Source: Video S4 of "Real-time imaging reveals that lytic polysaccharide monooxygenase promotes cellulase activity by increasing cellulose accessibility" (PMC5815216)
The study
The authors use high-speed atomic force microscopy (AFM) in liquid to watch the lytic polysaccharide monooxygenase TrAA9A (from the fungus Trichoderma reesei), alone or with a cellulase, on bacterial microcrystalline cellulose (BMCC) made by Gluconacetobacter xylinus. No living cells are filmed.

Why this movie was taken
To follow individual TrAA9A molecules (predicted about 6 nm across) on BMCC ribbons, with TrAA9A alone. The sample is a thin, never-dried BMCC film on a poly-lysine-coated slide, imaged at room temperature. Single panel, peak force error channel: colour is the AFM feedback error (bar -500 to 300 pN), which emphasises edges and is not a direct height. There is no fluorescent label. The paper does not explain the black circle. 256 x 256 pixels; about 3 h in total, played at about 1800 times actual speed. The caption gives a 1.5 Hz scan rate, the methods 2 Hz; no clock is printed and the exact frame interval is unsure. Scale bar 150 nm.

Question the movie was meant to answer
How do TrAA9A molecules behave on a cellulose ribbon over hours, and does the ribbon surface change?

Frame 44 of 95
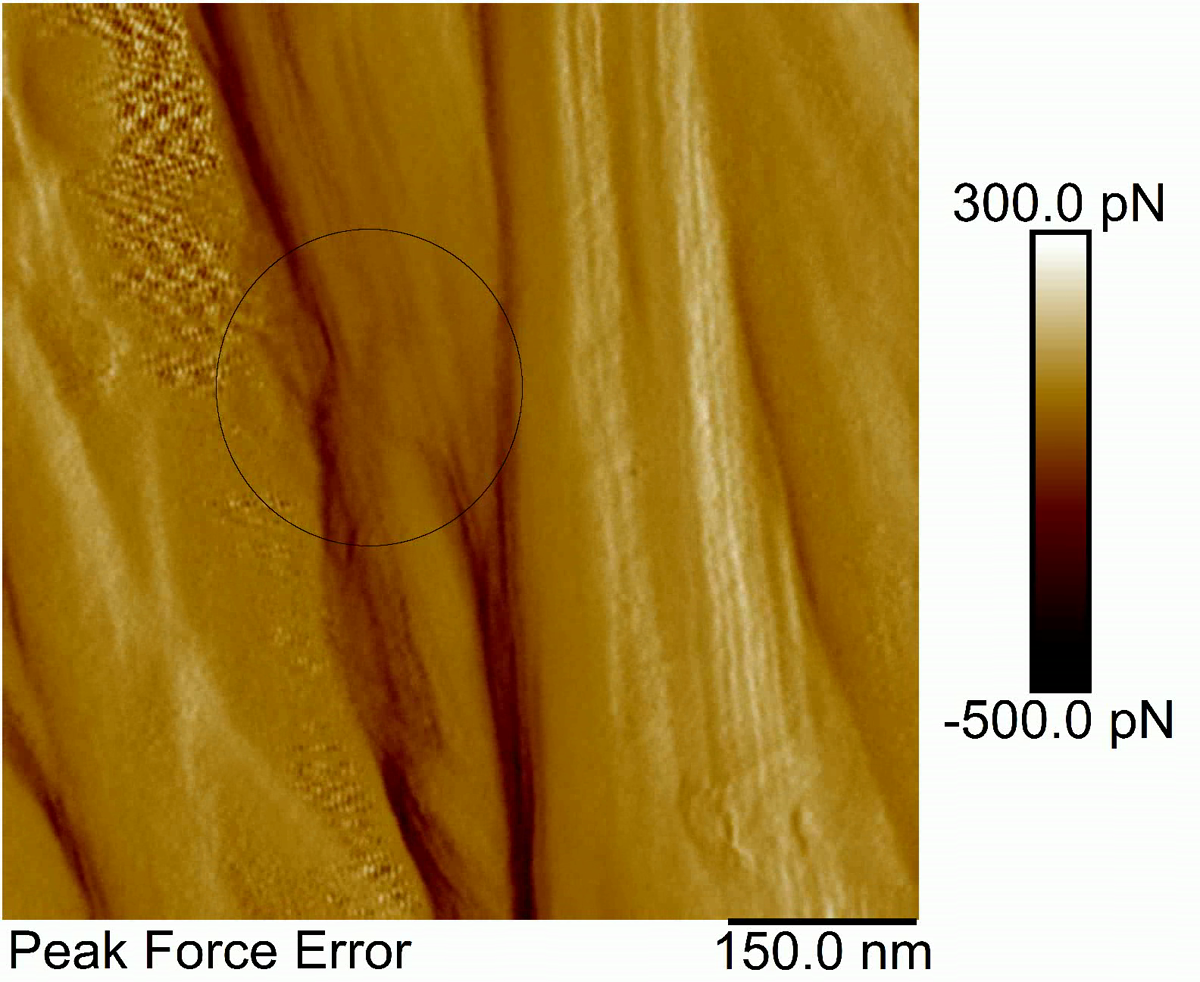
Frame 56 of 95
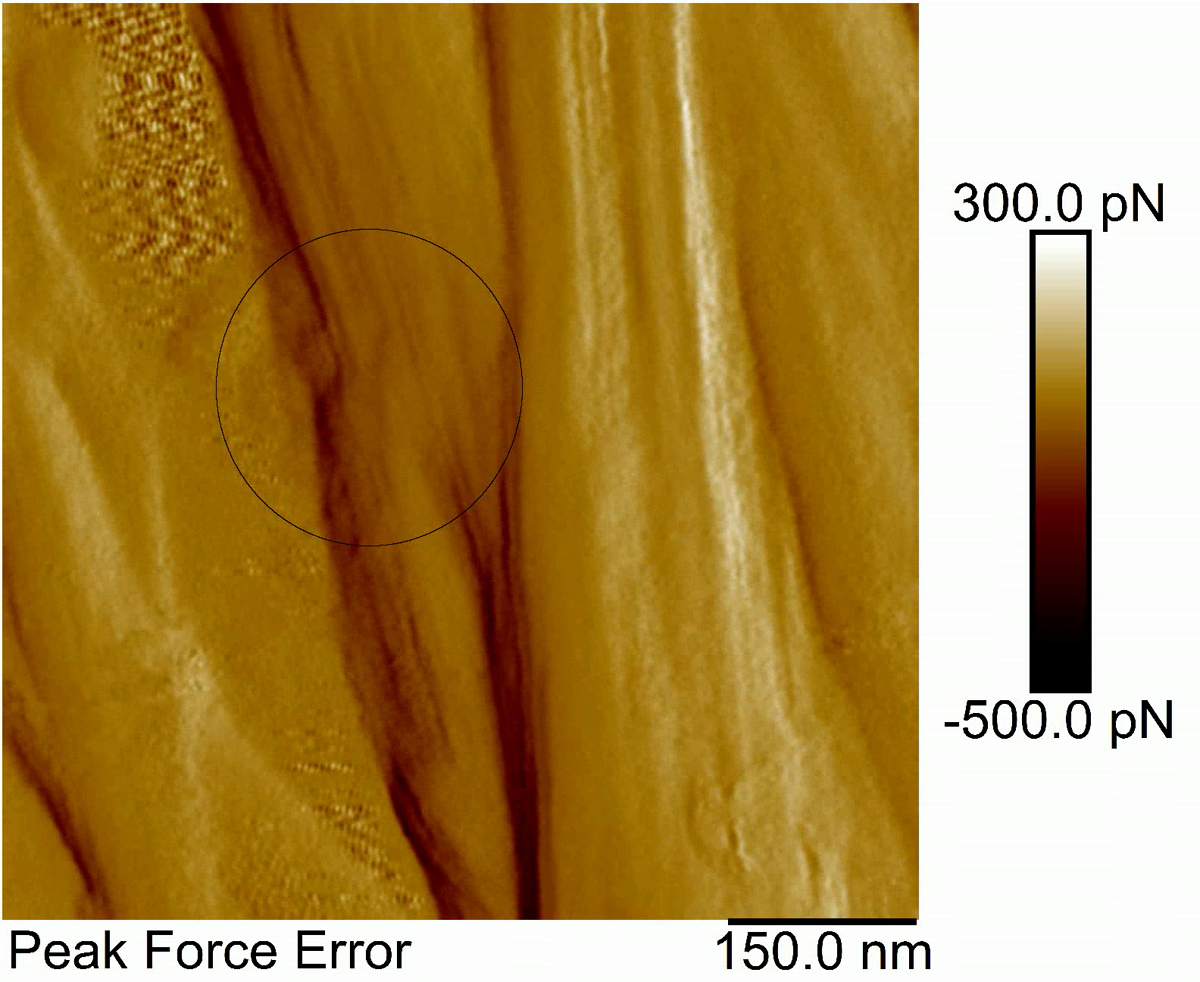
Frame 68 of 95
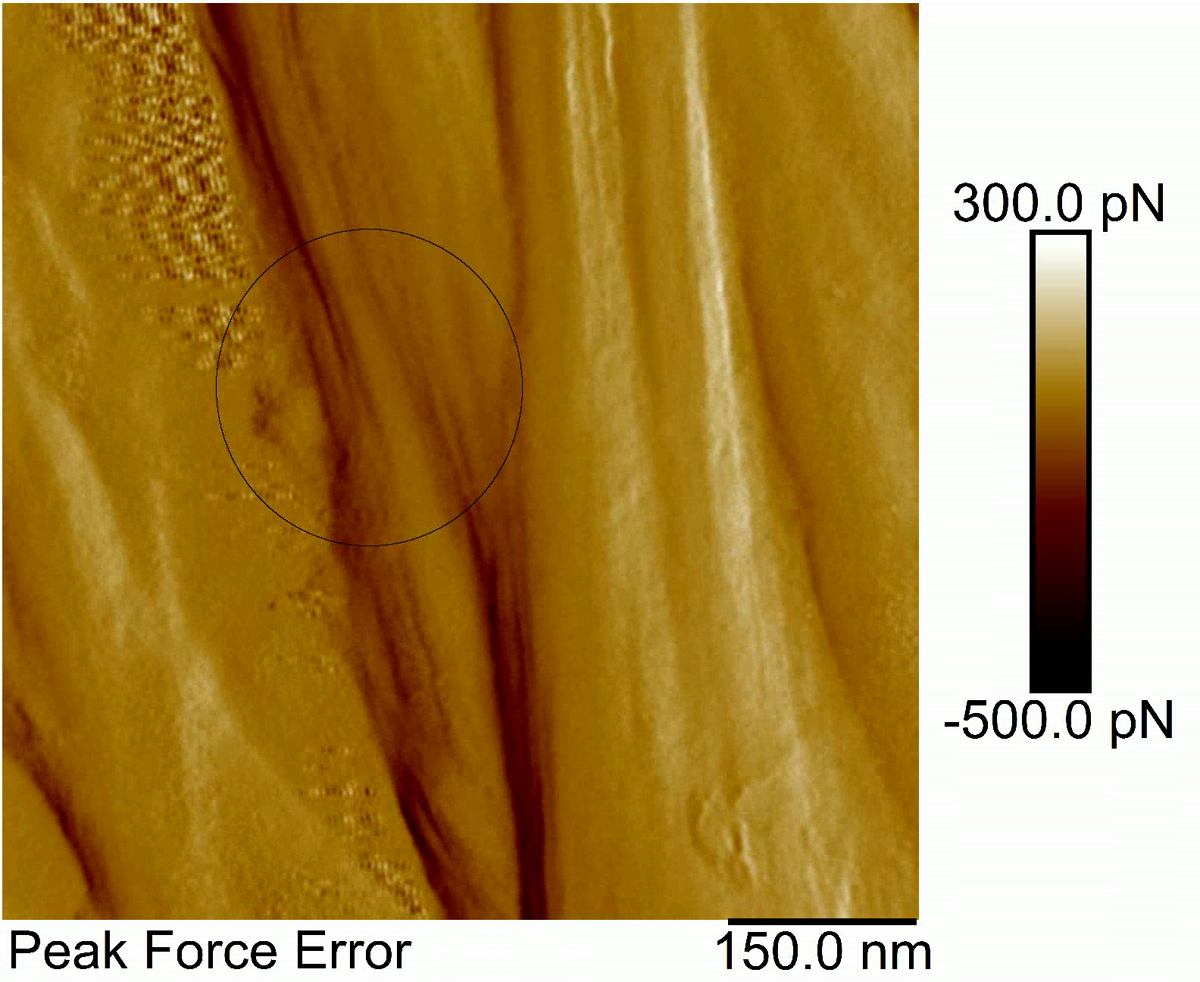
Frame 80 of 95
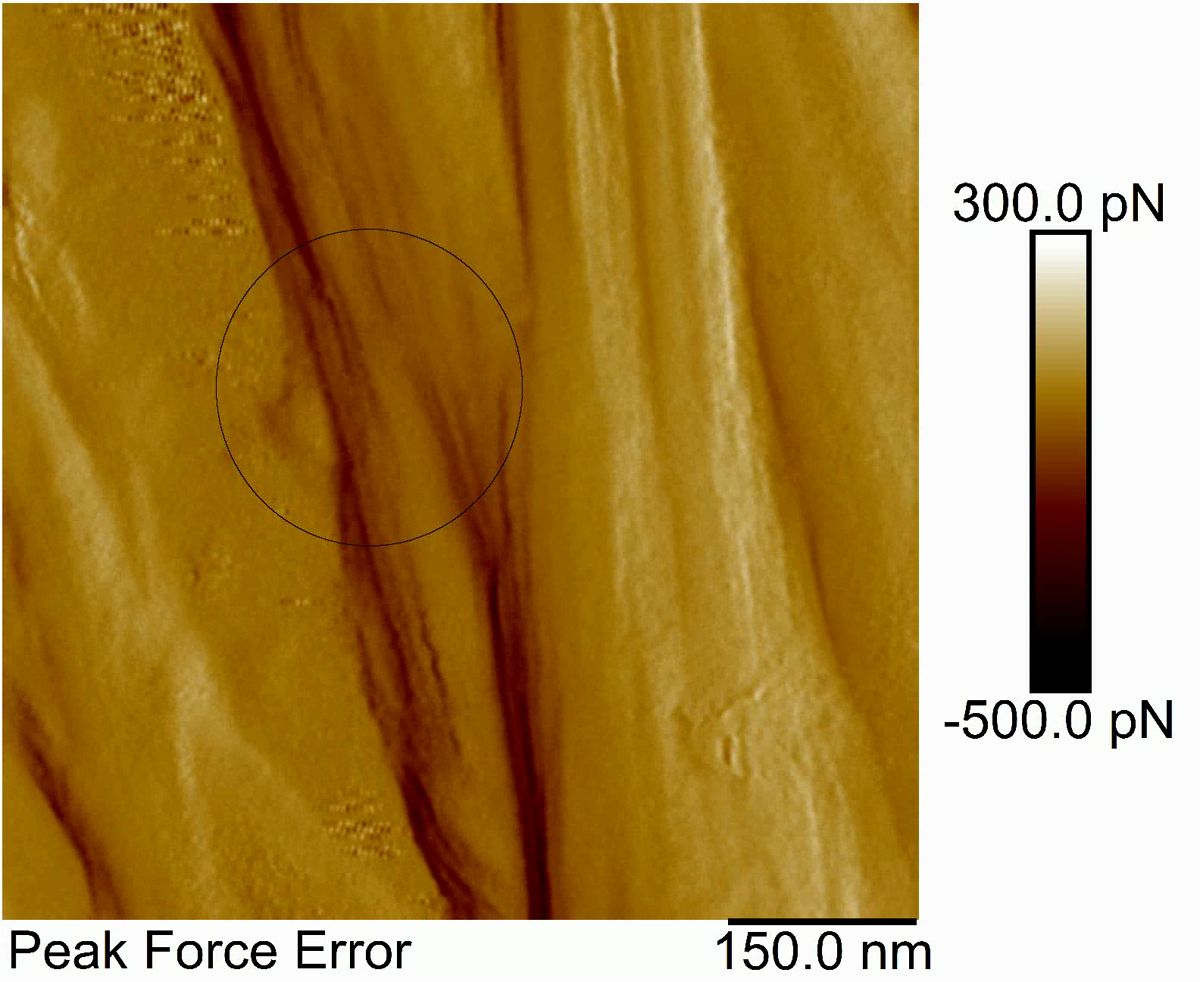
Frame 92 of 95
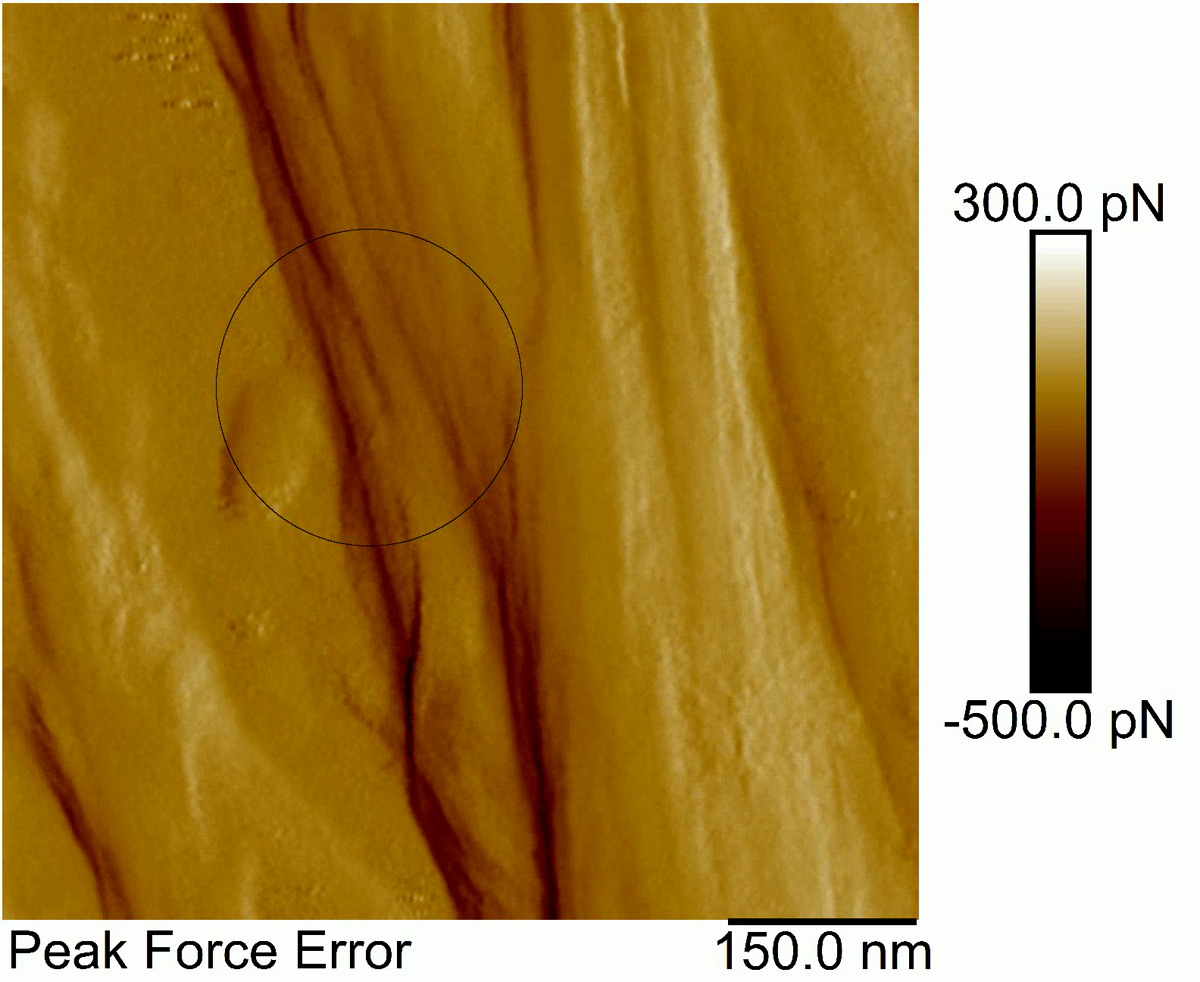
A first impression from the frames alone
Grooves sharpen slowly for over an hour before a deep gap opens abruptly at the same place. Frames: this slope is diffusely shaded early. Lengthwise streaks become clear at about frames 44-62, then wavy, beaded grooves at 80-86, with a branch splaying outward at 84-86. By frame 89 they are replaced by one deep, bent cleft that holds to 95. Inference: a gradual loss of cohesion may precede the sudden opening, so the rearrangement is not only abrupt. Accumulating cuts or repeated tip loading could both produce this sequence. A change in tip sharpness is less likely to explain it, because the later gap opens in the same strip.

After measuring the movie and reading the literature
Cellulose bundle grooves slowly, then suddenly rearranges
In one strip of one cellulose bundle, fine grooves slowly became clearer and a strand peeled sideways before the surface jumped into a deep bent gap between two images, but two other sudden jumps in the same bundle came without such a build-up, and enzyme action cannot be told from disturbance by the scanning tip.

What cannot be tested comes first. There is no enzyme-free movie, no unscanned area and no height channel for this strip, so neither enzyme action nor true depth can be shown. One test that could be run spoke against a general rule: of three abrupt rearrangements in this bundle, only one was preceded by clear groove sharpening.

That one case is real. On the left flank of the middle bundle a right-hand groove, nearly absent at the measured row up to frame 43, grows to about 60 pN by frames 80-83. A central groove roughly doubles. A left groove becomes distinct from about frame 63 and from frame 83 moves outward by about 20 nm, like a strand peeling off. Smooth control areas do not change. The strip as a whole, though, sharpens only from about frame 63, later than the first reader thought.

The opening falls between frames 86 and 87. The strip changes 4.4 times more than usual, while the upper bundle does not and the right cleft only slightly. The cleft does not simply follow the newest groove: at the measured row the right groove vanishes and the central one deepens. Strands sliding describe this better than one crack widening.

The other two jumps matter. At frames 6-7 a fold appears in the same bundle without build-up; at frame 65 it vanishes in mid-scan, leaving a horizontal break in the image. The bundle is therefore mobile from early on and can move while the tip is passing. The left groove strengthens at the time of this release, so part of the 'slow loosening' may be strain redistribution. Imaging conditions also drifted. Tip sharpness alone is unlikely, since other clefts did not sharpen and a strand moved.

Other movies supply no replicate. S3 appears to be the same place, zoomed and continued, where the cleft is lost in shading and partly re-forms. S5 shows no opening in sampled frames, and S6 is confounded.

The source paper already states that grooves appear, deepen and widen and that ribbons later split. Its Fig. 3a displays the grooved strip and the bent cleft without comment; Fig. S2, which may hold heights, could not be displayed. Late loosening of tip-movable strands is known for another LPMO. What is left as new is the time course in one strip. That the slow phase prepared the jump, or that the enzyme caused either, remains inference.

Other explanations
1. Repeated tip loading moves a soft or naturally loose bundle (about 35% as main driver, overlapping the best explanation). For: continuous scanning of this spot; jump during scan in frame 65; ringing and streaks beside the strip; loosened strands were movable by the tip in PMC5638905. Against: no comparable opening seen on the other ribbons in the field. Source Fig. 4 shows grooves at 4 h and splitting at 24 h, but does not say whether those areas had been scanned.
2. Enzyme-driven loss of cohesion (about 30% as main driver). For: timing after prolonged exposure, and the source's 4 h and 24 h snapshots. Against: nothing specific to enzyme at this strip; the frame 6-7 jump came early; no no-enzyme movie.
3. Strain release after the fold vanished at frame 65 (about 20% as main driver). For: left groove jumps from 11 to 50 pN at 63-70, when the fold goes. Against: the right groove had begun to show at about frame 44.
4. Tip or feedback change alone (about 10%). For: ringing rises to about 40 and falls to about 5 pN, ribbon noise falls from about 13 to 3.6 pN, so conditions changed over the same hour. Against: region contrast did not rise at other clefts (upper left 29.7 to 13.6, right 23.6 to 18.7, far right about 10); one strand moves. The upper middle bundle did rise slightly, 2.9 to 4.3.
5. Drift or bundle twisting (about 5%): lateral drift is about 60 px overall, but too slow for the jump.
6. Splice or encoding: rejected.

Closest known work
Nearest opened: PMC5815216 (source): same enzyme and recording; says grooves form, deepen and widen and ribbons later split. Left as new: timing in one strip, strand peeling, and the one-step rearrangement.
PMC5638905 (opened at matching passages): real-time AFM of NcLPMO9F on nanocrystals; partial fibril detachment late in treatment in about 10-20% of 150 crystals, loosened parts movable by the tip. Same: late loosening of strands and tip sensitivity. Differs: enzyme, substrate; no gradual groove curve before an opening in the passages read.
PMC4276861 (opened at matching passages): time-resolved AFM; LPMO slowly thins and fragments nanofibrils. Differs: no cleft opening in the passages read.
PMC5223172 (abstract only): LPMO 'nicking points' trigger disintegration of fibres after treatment and dispersion. Similar idea of weakening then separation; ensemble end point.

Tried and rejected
First colour calibration used the wrong bar extent, replaced in a check. Whole-panel registration gave false vertical shifts. Following only the darkest line of the right cleft gave a false jump at 62-70, removed by profile correlation. The right cleft's own small central dip is unsteady (37 to 78 to 25 pN) and is no reference.

Rejected: the jump as the movie's only large one (57 pN at 65-66); grooving as a general forerunner (1 of 3). Several other tile steps lie in the ringing zone or on the ground at the left and were not counted as bundle events; a 25 pN step at 64-65 (x 305, y 685) and a 24 pN step at 63-64 (x 230, y 460) touch the strip edge and were not counted separately from the 65 event.

S3 as an independent repeat rejected: after scaling, its first frame matches frame 95 by eye, bent cleft included. Correlation supports this only moderately (0.37, against 0.29 for frame 1 and at most 0.29 mirrored; later S3 frames 0.54-0.57 against late S4, 0.44-0.49 against early S4). Late S3 shows more deep clefts but its contrast and noise change strongly, so not counted. In S6 the opening between sampled frames 288 and 311 coincides with a background shift.

